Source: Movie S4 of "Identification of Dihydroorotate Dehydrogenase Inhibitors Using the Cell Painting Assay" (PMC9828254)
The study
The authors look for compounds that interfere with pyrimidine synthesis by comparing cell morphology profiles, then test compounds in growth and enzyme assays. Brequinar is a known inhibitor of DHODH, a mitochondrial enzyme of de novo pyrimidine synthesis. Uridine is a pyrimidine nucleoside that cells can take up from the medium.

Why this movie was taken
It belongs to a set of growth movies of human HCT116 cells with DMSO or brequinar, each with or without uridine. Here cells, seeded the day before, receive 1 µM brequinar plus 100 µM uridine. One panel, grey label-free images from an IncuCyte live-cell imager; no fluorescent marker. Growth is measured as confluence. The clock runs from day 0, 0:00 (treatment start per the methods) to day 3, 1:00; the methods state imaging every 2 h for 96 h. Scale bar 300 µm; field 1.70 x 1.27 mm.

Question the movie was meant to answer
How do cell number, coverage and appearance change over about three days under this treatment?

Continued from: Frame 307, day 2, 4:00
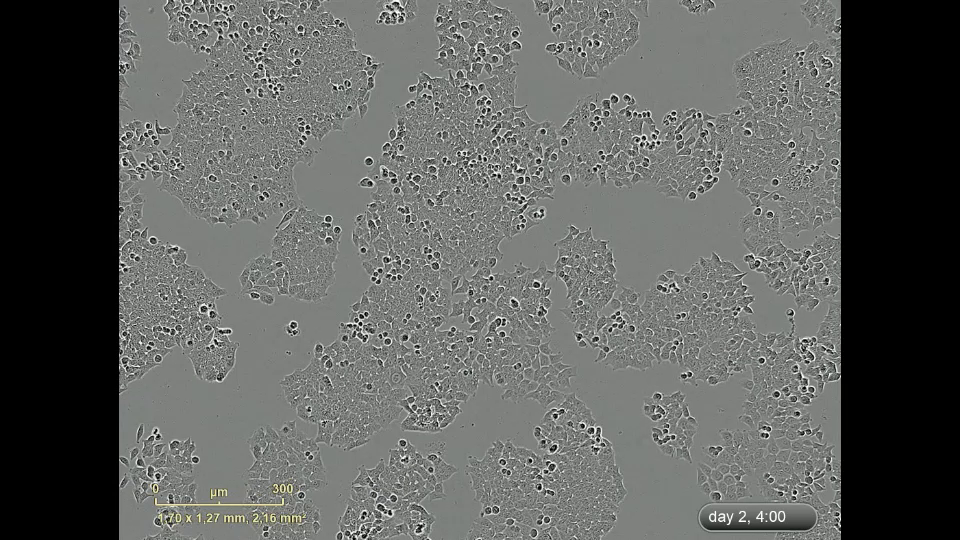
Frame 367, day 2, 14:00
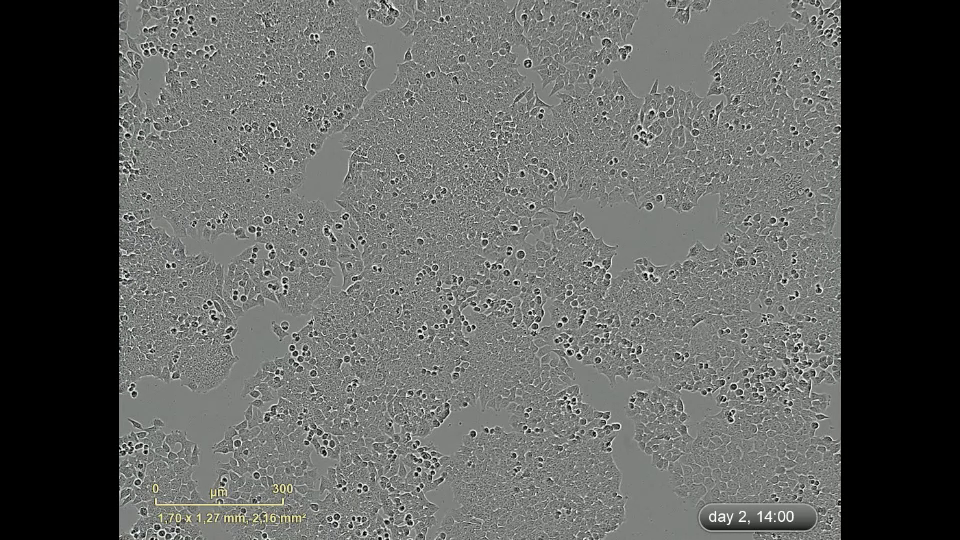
The separate islands have become one largely continuous epithelium, with coverage rising from about 70% to about 90%. The left island links to the colony above it and to the central mass by about 7 h, and the left-edge colony then joins them. The upper-left colony meets the central mass by 14 h, enclosing a gap. On the right, a small hole closes gradually as sheets advance around the few round cells inside it. Edge protrusion and new cadherin contacts probably drive this closure, while division probably supplies cells, because the central mass stays densely packed as it flattens.

Contraction continues even in large sheets. Just below the closing hole on the right, round cells become more numerous after about 10 h and are most crowded at 14:00, while the sheet beneath them smooths over the same hours. The opposite trends in adjoining tissue again point to local tension rather than a signal reaching the whole well. The probable multinucleate giant cell above keeps its cluster of round bodies throughout, undivided while ordinary cells pack around it.

Such expansion at 62 h is hard to explain by leftover nucleotides if DHODH is blocked, so salvage is likely, though unproven without the brequinar-only comparison.

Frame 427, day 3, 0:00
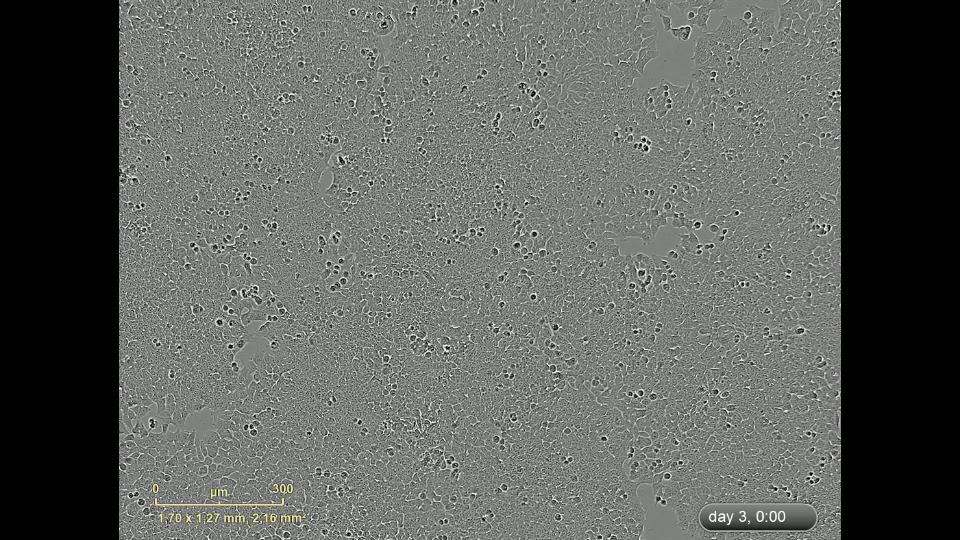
The epithelium is now closing its last gaps, and by 72 h the cells cover nearly all the plastic, up from about 90% to about 98%. The narrow lower-central gap seals first, by about 17–18 h, and the small gap to the lower left of the oval one is gone by about 22 h. The oval gap between the upper-left and central sheets shrinks steadily from about 12,000 µm² to a sliver of under 1,000 µm². Flat cells with pointed fronts border several gaps, favouring crawling by protrusion. The oval gap's smooth, curved side may instead be under actomyosin tension, though no marker shows this.

Interior cells stay small and densely packed as the gaps fill, so proliferation probably supplies much of the new cover. The beaded right-hand sheet smooths by about 22 h, while the sheet below it beads around 19–21 h and is smooth again by day 3, 0:00. A cluster beside the larger left-hand gap rounds up from about 22 h, so local contraction persists. Scattered round cells could be mitotic, loosely attached or dying.

Near-confluence fits sustained uridine salvage, but coverage is saturating and will soon under-report further division.

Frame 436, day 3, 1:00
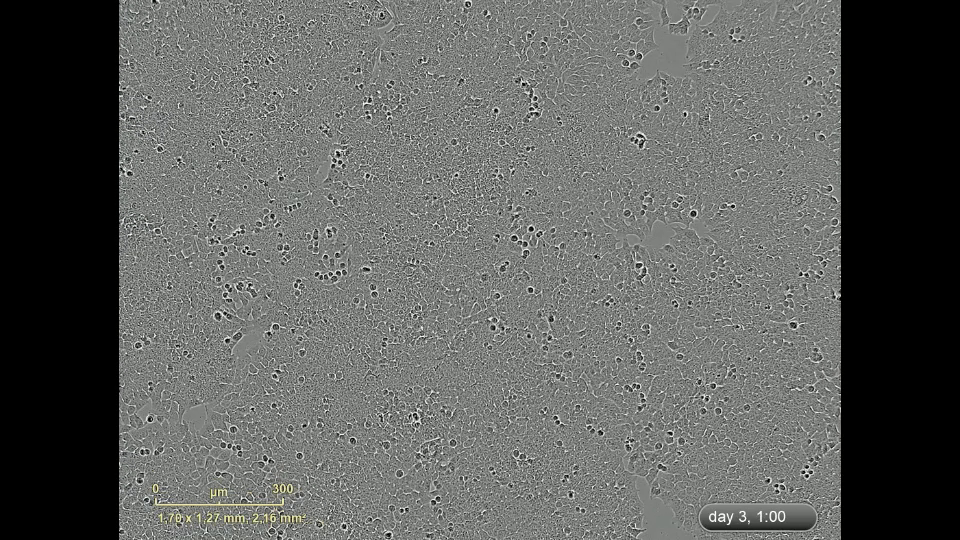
The epithelium keeps sealing its remaining holes, and even one hour brings visible closure. Flat, pointed cells extend across the upper part of the larger left-hand gap, while the gap right of centre shrinks between several pointed fronts. Both fit crawling by actin-driven protrusion better than a purse-string contraction. The small oval gap narrows to a sliver, with a few round cells now crowded along one side. The gap at the lower right edge changes little, so closure is locally uneven.

Rounding remains reversible in near-confluent tissue: a cluster of round cells near the centre largely flattens into the sheet, while about six line up in an arc in the looser patch left of centre. Loose attachment or contraction is likelier than mitosis for such grouped cells.

The population ends at 73 h nearly confluent and without widespread loss. That fits growth sustained by uridine salvage, assuming the inferred treatment is right; DHODH inhibition and its rescue still need the matching brequinar-only movie.

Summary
HCT116 cells need pyrimidine nucleotides for every cycle. If the inferred treatment is right, brequinar blocks their synthesis at DHODH, and uridine enters below the block through salvage kinases. At 0 h the cells are sparse, mostly compact and grouped in small clusters, covering about a tenth of the plastic. By 19 h the clusters are larger but coverage has risen only modestly, as cells crawl, join and repeatedly round and respread. By day 1, 7:00 many clusters have become cohesive islands. By day 1, 20:00 broad epithelial masses have formed by spreading, fusion and probably division, and cells inside them stay small. The islands then link into a nearly continuous sheet covering about 90% by day 2, 14:00. Flat, pointed cells border the remaining gaps, which shrink until coverage reaches about 98% on day 3. Actin-driven protrusion and cadherin contacts probably drive spreading and joining, while proliferation supplies most of the cells. No widespread loss appears.

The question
The descriptive part is answered clearly. Coverage rises from about 10% (0:00) to roughly half (day 1, 20:00), about 70% (day 2, 4:00) and near-confluence (day 3, 1:00), while appearance changes from scattered compact cells to a packed epithelium. Covered area doubles about every 19 h up to day 1, 20:00. Cell number plainly increases many-fold: the final cells are small yet fill the field, so spreading alone cannot explain it. Exact counts and cell doubling time remain uncertain because of hidden borders, stage shifts and saturation.

Rescue is supported only if the labels hold. The companion file s003, brequinar alone by the same numbering, grows almost like this culture for about 30 h, then levels off near 45–50% coverage with large flat cells and visible nuclei. Growth after the first day and a half is therefore the informative part, and here it continues to confluence. In other cultures uridine reverses brequinar's growth inhibition (PMC1977736). But file order is doubtful as a guide: s001, which should then be DMSO, also stalls near half coverage, odd for an untreated control. This culture clearly belongs with the freely growing files, such as s002 and s008, but whether it is the rescued culture or an uninhibited control cannot be told from images.

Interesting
1. Islands repeatedly round into beads and flatten within hours, out of step with neighbours; one broad left-hand island went from flat to beads and back between day 1, 6:00 and 15:00. Similar rounding occurs in the freely growing s002, while the stalled s001 and s003 lose most round cells after the first day. Rounding thus goes with growing cultures rather than with toxicity, and probably mixes mitosis with local tension and weak adhesion. The reversibility is clear, the cause unsure. Test with myosin and E-cadherin reporters, ROCK inhibition and coated plastic.

2. One lone sphere below mid-field came to rest between 2 and 3 h and stayed single, unspread and about 14–15 µm wide until a neighbouring island reached it around day 1, 22:00. It may be loosely attached, arrested or dead. The faint granular patch beside it also appeared between 2 and 3 h, already full size, and then kept its shape, so it is more likely settled residue than a cell. Confidence is good for the history, low for the sphere's state. Test with viability and FUCCI markers.

3. The patch of round bodies in the upper-right sheet is probably a single multinucleate giant cell. A tight clump opened by 2 h into one flat outline about 60 µm across, and about ten nucleus-like bodies stayed together at its centre through at least day 2 while ordinary cells grew around it. It was present too early to be blamed on treatment. Giant cells are known in tumour cell lines (PMC5923373). Persistence is sure, identity moderate: a nuclear stain, membrane dye and confocal sections would separate it from vacuoles or engulfed cells.

